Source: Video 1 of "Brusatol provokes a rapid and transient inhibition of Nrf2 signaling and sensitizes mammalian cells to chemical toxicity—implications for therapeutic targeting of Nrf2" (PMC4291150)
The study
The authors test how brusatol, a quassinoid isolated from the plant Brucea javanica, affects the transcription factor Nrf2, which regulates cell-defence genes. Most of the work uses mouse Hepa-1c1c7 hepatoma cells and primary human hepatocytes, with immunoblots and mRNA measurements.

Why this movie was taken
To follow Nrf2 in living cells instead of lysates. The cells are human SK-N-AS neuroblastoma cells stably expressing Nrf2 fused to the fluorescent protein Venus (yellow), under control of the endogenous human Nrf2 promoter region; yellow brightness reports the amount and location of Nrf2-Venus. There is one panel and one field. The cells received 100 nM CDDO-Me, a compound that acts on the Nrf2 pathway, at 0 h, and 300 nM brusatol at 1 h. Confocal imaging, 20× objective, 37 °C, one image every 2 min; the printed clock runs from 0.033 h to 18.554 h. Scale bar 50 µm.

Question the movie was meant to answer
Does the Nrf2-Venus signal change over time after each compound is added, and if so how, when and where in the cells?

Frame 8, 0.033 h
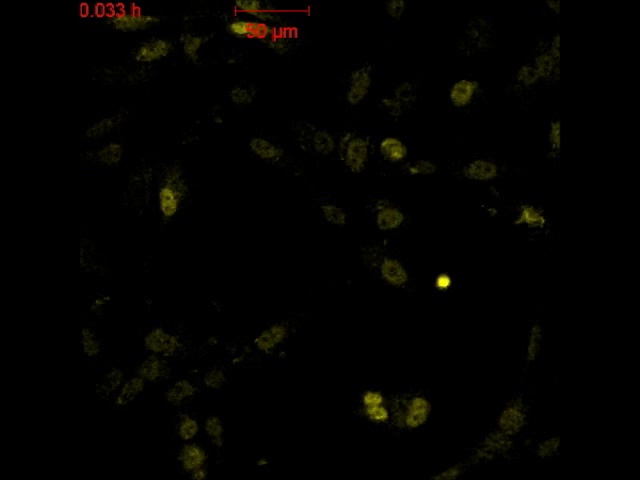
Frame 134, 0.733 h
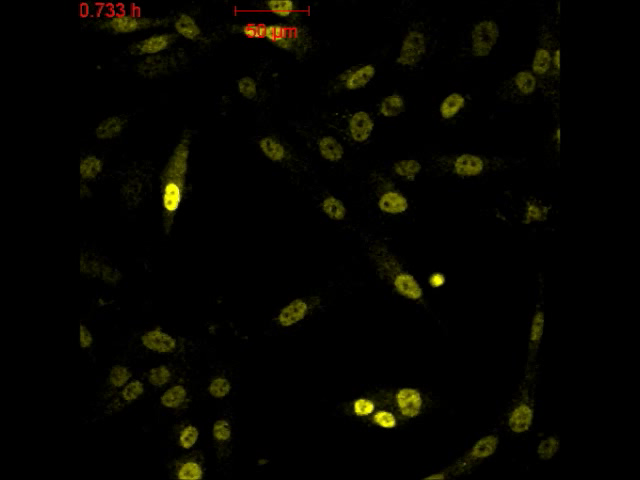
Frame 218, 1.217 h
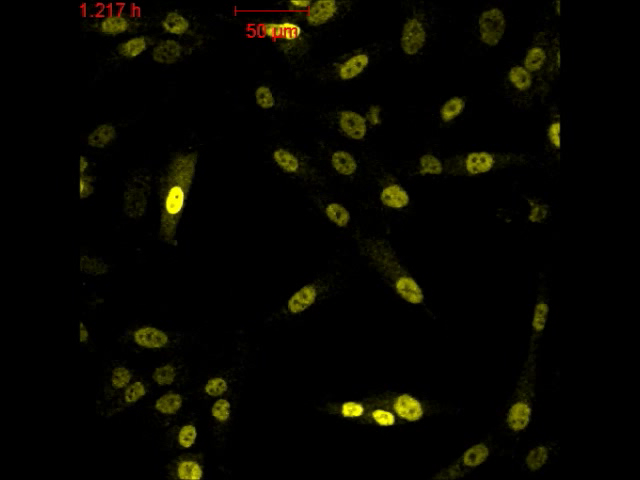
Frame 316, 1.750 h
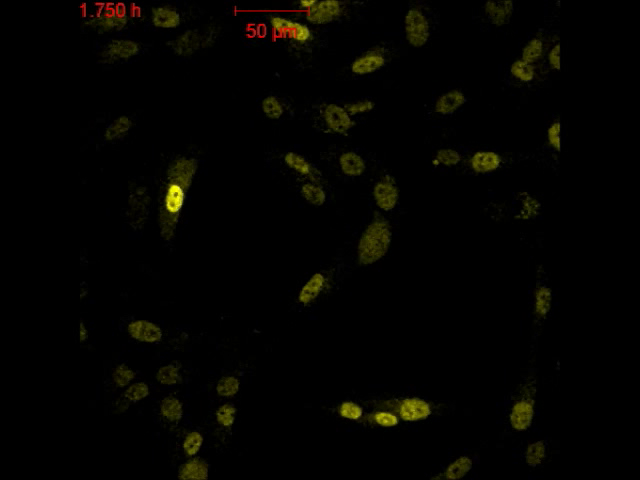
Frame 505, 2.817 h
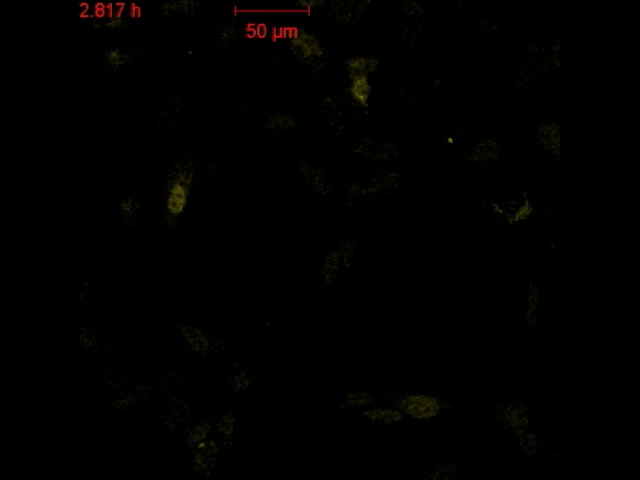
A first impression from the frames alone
The CDDO-Me rise and the brusatol fall run on similar time scales, so one unchanged Nrf2 removal rate might explain both. Notes from the movie: typical nuclei rise from about 0.25 h, reach about three times their start by 1.1-1.2 h, then fall with a half-time near 25-30 min. Established kinetics: after a sudden change in degradation, a pool approaches its new level at the new removal rate, and after synthesis stops it decays at that same rate. Inference: CDDO-Me slowed removal, and brusatol then stopped most synthesis without speeding removal. If synthesis was constant during the rise, the resting half-life would be about a third of the decay half-time. The notes call translation block and faster degradation indistinguishable, but comparing the two slopes within single cells could partly separate them. It also implies that fairly fast disposal persists with CDDO-Me present. The rise is too short and maturation too uncertain for this to be proof.

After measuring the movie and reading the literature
One Nrf2 removal rate fits but isn't proven
In 20 of 20 measured nuclei Nrf2 rises more than two-fold after the first drug and then falls after brusatol, and although one unchanged removal rate can fit both phases, so can half that rate, often a two- to three-fold faster rate, or increased Nrf2 production, so the movie cannot decide.

The tests that would settle this, cycloheximide after CDDO-Me, CDDO-Me alone and a turnover chase, are absent from the paper's single movie. The one test available, fitting equal against unequal removal cell by cell, does not decide the question.

What is seen: in 20 tracked nuclei of one field, Nrf2-Venus rose more than two-fold in 20 and more than three-fold in 17, and fell more than five-fold in 19. The rise starts near 0.2-0.3 h, and the median peak is at 1.20 h; dish handling is visible at about 1 h. The fall has no single half-time. It begins at 54 min, passes 27 and ends near 20, and it accelerates in 18 of 20 nuclei even with 4 or 8 grey levels added back. The clipped black level exaggerates only the latest part. Slow entry of brusatol and maturation of Venus already made probably explain the slow start, but that is inference.

What the fits say: one removal rate, with production stopping after brusatol, fits the mean closely with a half-time of 21-25 min. So the reader's idea is allowed. Halving removal after brusatol fits no worse by a quarter in any nucleus. Tripling it stays within ten per cent in 12-14 of 20. A model in which CDDO-Me raises production and removal never changes is within ten per cent in 20 of 20. Synthetic traces show why: the fit cannot see a threefold speeding up, though it partly sees a threefold slowing. The very short resting half-life is therefore not a measurement.

Two forms are disfavoured. A fourfold slowing after brusatol is clearly worse in 10-13 nuclei. Prompt acceleration of removal with synthesis intact is worse in 18-20. Acceleration that ramps up over hours is not excluded, and beats the equal-rate model in 4-8 nuclei. The data thus lean towards loss of production, in line with the paper's unchanged mRNA and its depletion despite Keap1 knockdown or MG132, although in another cell line. Against a general translation block, the paper shows four other proteins persisting.

The source paper shows this experiment only as stills in Fig. 3C and in text, cites a 15-30 min half-life and suggests repression of Nrf2 translation. Fig. 4 repeats the drug order in hepatocytes at coarse times. Later papers cite brusatol as a global synthesis inhibitor, and live-cell Keap1-Nrf2 work already holds that accumulation needs new translation. Fast decay after production stops is therefore ordinary. What is left is a cautionary result for this movie: similar time scales do not fix the removal rate.

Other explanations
1. CDDO-Me raises effective production with one removal rate throughout. Fits within 10% of the reader's version in 20 of 20 nuclei and beats it in 10 (offset 0) or 8 (offset 4) of 20; production about 4.1-4.4x, removal 1.6-2.0/h. AGAINST: CDDO compounds are established to act through Keap1 (outside knowledge). About 15% as sole cause. A two-pool version, newly made Nrf2 escaping inactivated Keap1 (PMC4165437), was not fitted.
2. Brusatol stops synthesis and also changes removal, from half to about threefold. Not excluded (12-20 of 20 nuclei within 10%). About 45%.
3. Brusatol only accelerates removal, synthesis intact. With onset constant up to 0.3 h: 0 of 20 nuclei within 10%, error more than 1.25x in 20 of 20 (offset 0) and 18 of 20 (offset 4); mean rms 3.1 and 2.7. With a ramp constant of up to 3 h it recovers: within 10% in 6 and 10 of 20, beating the equal-rate model in 4 and 8 of 20. The quick form is disfavoured; the slow form is not excluded. About 10%. The source's MG132, Keap1 siRNA and 20S data argue against it in another cell line.
4. Display floor, focus or bleaching. The floor biases late numbers; later visible recovery argues against bleaching as the cause of the fall. Not the whole cause.
5. Maturation and drug-entry lag explain part of the slow early fall: likely, and not separable from a gradual brusatol effect.

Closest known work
Nearest opened: PMC4291150 (source; text and the figures listed): same movie, rise and fall, translation suggestion; no rate comparison.
PMC4165437 (opened at passages): review of Keap1-Nrf2 cycling in live cells; newly translated Nrf2 escapes inactivated Keap1, and inducers do not stabilise Nrf2 without translation. Same synthesis/removal logic, no brusatol in the passages read.
PMC12350768 (opened at passages): live-cell Nrf2 turnover by FLIM-timer; resting half-life about 20 min.
PMC6554866 and PMC9496058 (opened at passages): cite Vartanian 2016 as establishing brusatol as a global protein synthesis inhibitor, and others for increased Nrf2 ubiquitination. Vartanian itself was not found in the search and not read.
PMC12166428 (abstract only): de novo Nrf2 translation under oxidative stress.
Left as new: only the single-cell time course of this movie and the finding that its two phases do not fix the removal ratio. The expected behaviour, short-lived Nrf2 decaying when synthesis stops, is known.

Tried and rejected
Whole-field means were replaced by tracked nuclei. Saturated, edge, merged and lost tracks were left out, including the brightest cell; no tracking of excluded cells was repaired by hand. First least-squares fits hit local minima (the free model was worse than the nested one in several rows) and are not used. Random curve libraries are sparse; they were replaced by fixed-ratio refits of the mean and of each nucleus. An earlier statement that the fit is blind to threefold changes in either direction was narrowed: it is blind to speeding up, partly sensitive to slowing. Parameter bounds (lags, maturation) were chosen by me and affect the range; several high-ratio fits sit at the brusatol-lag bound of 0.6 h. Linear LUT assumed. Two-pool models not fitted. The source paper was opened alongside the first pixel measurements.

